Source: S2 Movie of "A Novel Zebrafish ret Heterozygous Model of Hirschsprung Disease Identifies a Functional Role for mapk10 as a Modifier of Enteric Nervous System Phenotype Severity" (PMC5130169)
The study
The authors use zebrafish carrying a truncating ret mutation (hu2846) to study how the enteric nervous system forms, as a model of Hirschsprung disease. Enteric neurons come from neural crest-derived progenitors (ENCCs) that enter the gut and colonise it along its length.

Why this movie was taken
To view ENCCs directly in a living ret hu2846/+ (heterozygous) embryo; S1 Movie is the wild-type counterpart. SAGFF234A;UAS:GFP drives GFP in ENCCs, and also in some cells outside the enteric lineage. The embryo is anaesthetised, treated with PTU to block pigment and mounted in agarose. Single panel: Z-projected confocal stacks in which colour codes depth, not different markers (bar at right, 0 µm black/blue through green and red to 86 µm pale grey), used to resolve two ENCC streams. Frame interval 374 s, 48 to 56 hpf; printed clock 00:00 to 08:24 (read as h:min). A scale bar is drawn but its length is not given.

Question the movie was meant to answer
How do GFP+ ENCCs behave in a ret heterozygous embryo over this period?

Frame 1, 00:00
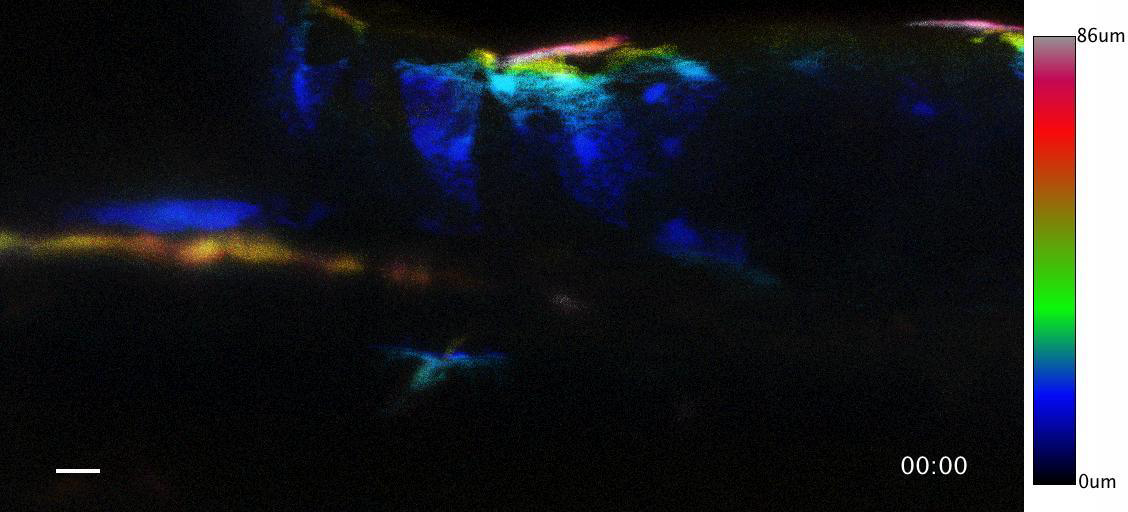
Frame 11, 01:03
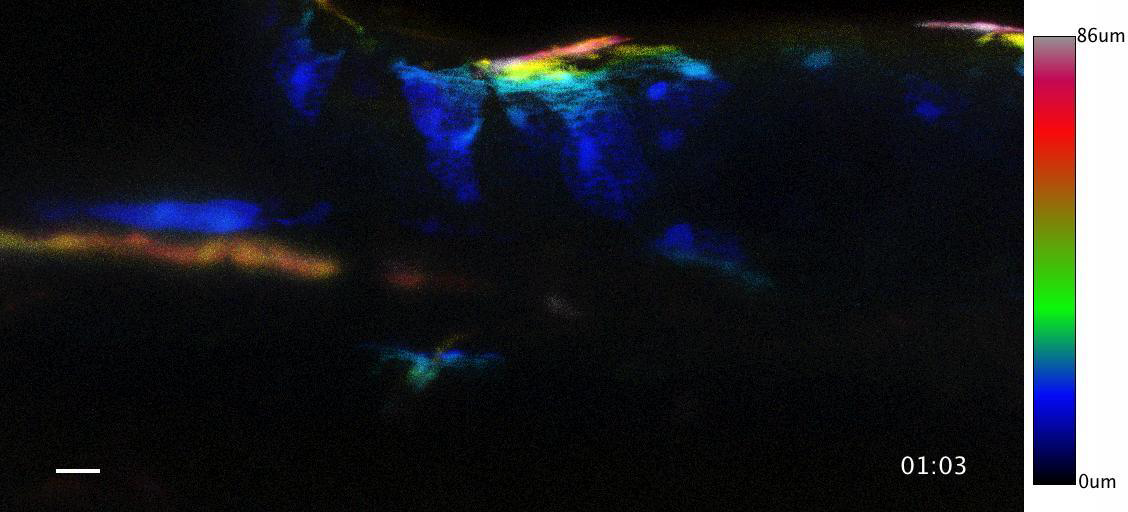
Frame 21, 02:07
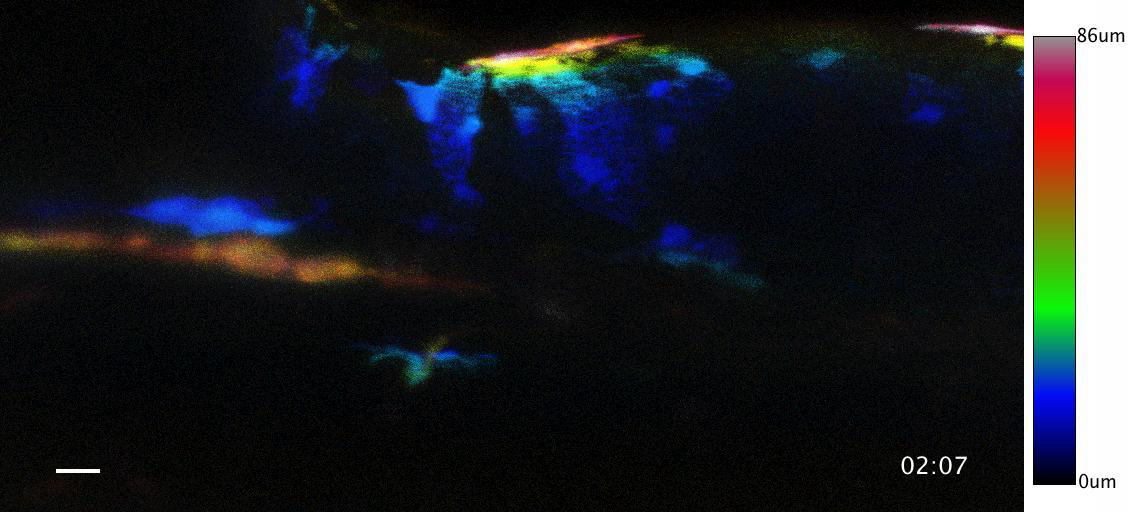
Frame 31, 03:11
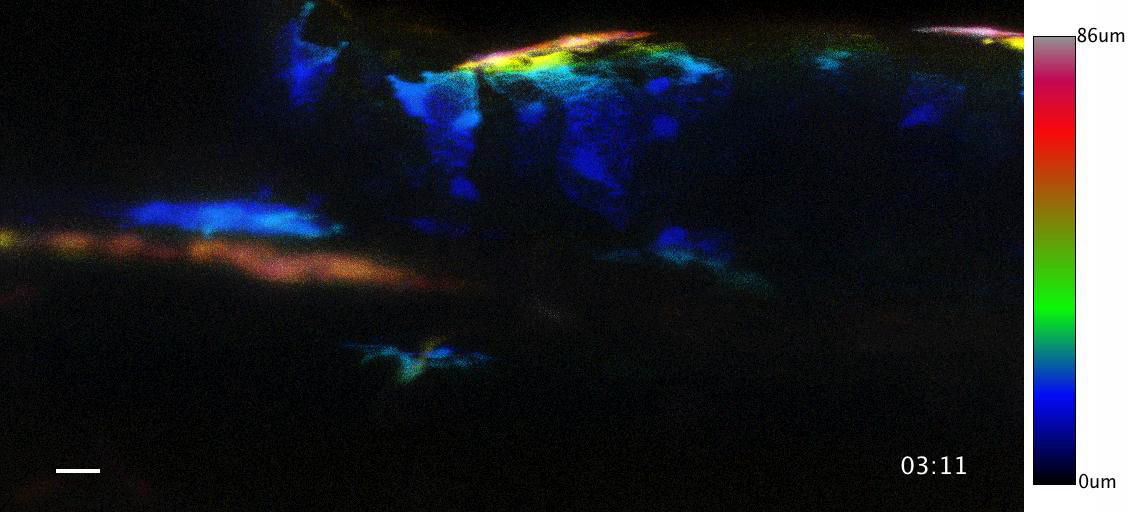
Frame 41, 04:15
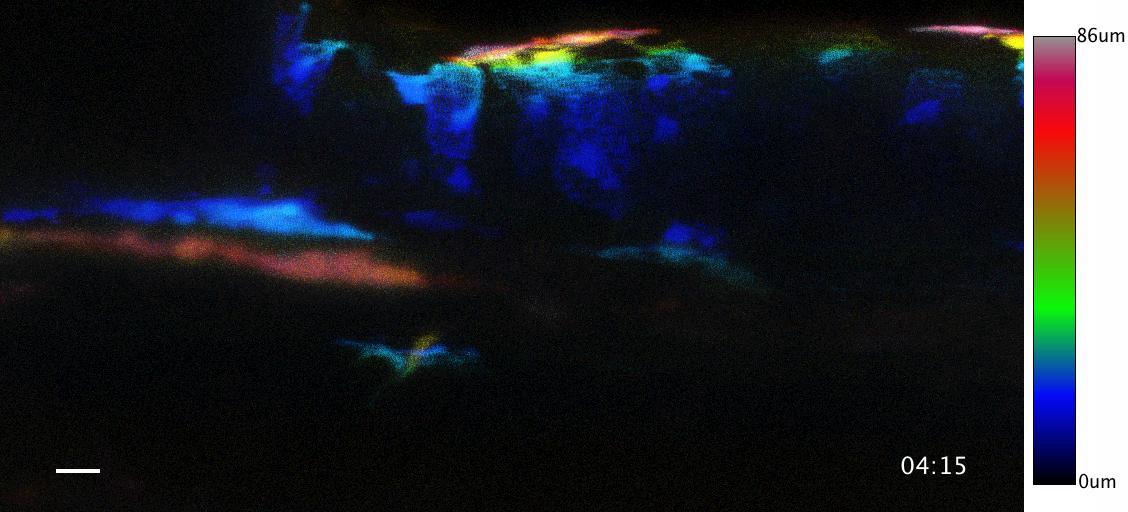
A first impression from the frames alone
Both chains migrate by the same mechanics but cover about half the wild-type distance. The frames show net advance of nearly five scale bars for the deeper front and nearly six for the shallower. The earlier comparison with S1 gave about ten or more and eleven. Established knowledge is that Gdnf-Ret signalling supports ENCC migration, proliferation and survival. I infer that losing one ret copy may lengthen pauses or reduce pushing from behind instead of abolishing the probe-then-translocate cycle. One embryo per genotype, an assumed equal scale and possible differences in stage or gut level make this only suggestive.

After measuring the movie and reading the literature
Losing one ret copy slows gut nerve progenitors
In this one zebrafish embryo with a single working copy of ret, both streams of future gut nerve cells moved at about 55-62% of the speed seen in the one normal-embryo movie, a slowing that the paper itself measures and reports.

What cannot be tested here comes first. There is one embryo per genotype, the gut level is not matched, and single cells overlap in projection. These movies can show that one embryo's chains were slower, but not why.

The progenitors of the gut's nervous system advance as two chains. In 2 of 2 streams the single heterozygous embryo is slower than the single wild type. The drawn scale bars, frame size and clock agree, and the heterozygote movie has no repeated frames. Over frames 1-72, before the shallow heterozygous front fuses with GFP+ cells ahead of it, heterozygous advance is 0.61-0.62 of wild type in the deep stream and 0.55-0.56 in the shallow. Drift correction widens the gap slightly. In 50-minute windows the heterozygote reached the wild-type median in 0 of 9 deep and 1 of 9 shallow windows. The figure depends on the chosen front: an isolated deep cell stayed still for at least five hours, and counting it lowers the deep ratio to 0.38. The wild-type chain also absorbs a still cell, so that behaviour is not peculiar to the mutant.

The reader's mechanism, the same movement with longer pauses or less push, is not established. Speed during advance was lower in the heterozygote at every setting tried, and stalled time was higher in nearly all, sometimes only barely. Both would follow from general slowing, and one deep stall coincides with meeting the isolated cell. I withdraw my earlier statement that stalling differed clearly only in the shallow stream. The streams are not thinner near the front, and the paper finds equal BrdU and no TUNEL signal, which speaks against a depleted chain. Pressure itself was not measured.

Two things count against 'half'. The wild-type movie is faster than the plotted wild-type mean, and heterozygotes vary widely, some with normal neuron numbers. Late shallow advance in the heterozygote may approach wild-type speed, although merging contaminates that measurement.

The main result is already the source paper's. It reports 30% slowing at 48 hpf and 25% at 72 hpf, plots it in Fig 2B, and shows stills of these two movies in Fig 2A. The nearest other work I opened shows slower individual cells after EDNRB perturbation in mouse and delayed colonisation in Ret51 homozygous mice. Nothing in the main claim is left as new. A beaded GFP+ strand that extends rostrally to meet the front is a side observation in one embryo, of unknown identity.

The observation is real, its size is inflated by the pair chosen, its cause is supported by the paper rather than by these movies, and its interest is low.

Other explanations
1. Less push from behind (fewer or sparser cells). Untested here: cells were not counted. Against: streams are not thinner or broken near the front (FWHM 21-28 px in het, 14-20 in WT; gap fraction 0); paper finds equal BrdU, no TUNEL, larger and rounder front. But width is affected by blur and depth, and equal BrdU does not measure pressure. About 10% as main cause.
2. Different stage or gut level. Untested: somites not visible. For: WT deep front starts further into its field. Against: plotted group difference. About 30% as contributor to this pair's gap, under 10% as sole cause of the group effect.
3. Ordinary variation between embryos. For: WT movie above its mean; heterozygotes vary. About 60% as contributor to the excess over the published 30%.
4. Scale, drift or threshold artefact. Tested and not supported, though the drawn bars are assumed true. About 5%.
5. Front identity. Tested: moves the deep ratio between 0.38 and 0.62; changes size, not direction.

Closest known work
PMC5130169 (source; opened): nearest, same result from the same movies plus a group plot. Difference: 30% there against 38-45% (time-matched, contiguous front) in this pair.
PMC4101823 (opened, passages): mouse explants; EDNRB perturbation lowers individual ENCC speed rather than directionality, and solitary ENCCs occur transiently at the front, usually for 2-3 h and once for 14 h. Same: speed affected, solitary cells. Differs: EDNRB, mouse, single cells.
PMC9186293 (opened, passages): Ret51/51 mouse, delayed colonisation, argued to be a direct Ret effect rather than population pressure. Differs: homozygous, fixed tissue, heterozygotes as controls.
PMC9779438 (opened, passages): ret:GFP zebrafish with two streams at 60 hpf; no heterozygote speed found in passages read.
Left as new: nothing in the main claim; only an unreplicated description of front traces.

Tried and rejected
Colour-difference kymographs: hue shifts with depth, so WT shallow cells vanish from the blue signal. Low-threshold and full-length het shallow tracking (338-458 px): the front jumps onto the resident strand from about frame 73, so frames 1-72 are used. Phase correlation in the ventral WT box was unstable; replaced by template tracking, which is weak for faint landmarks. Withdrawn from my first report: 'longer pauses clearly only in the shallow stream', which depends on window and cut-off. Het shallow advances of 28, 59, 106, 124 px per 2 h might suggest late WT-like speed, against a constant slowing; merging with isolated cells contaminates them, and the one window at or above the WT median falls in that period. Single-cell tracking and somite matching were not possible.

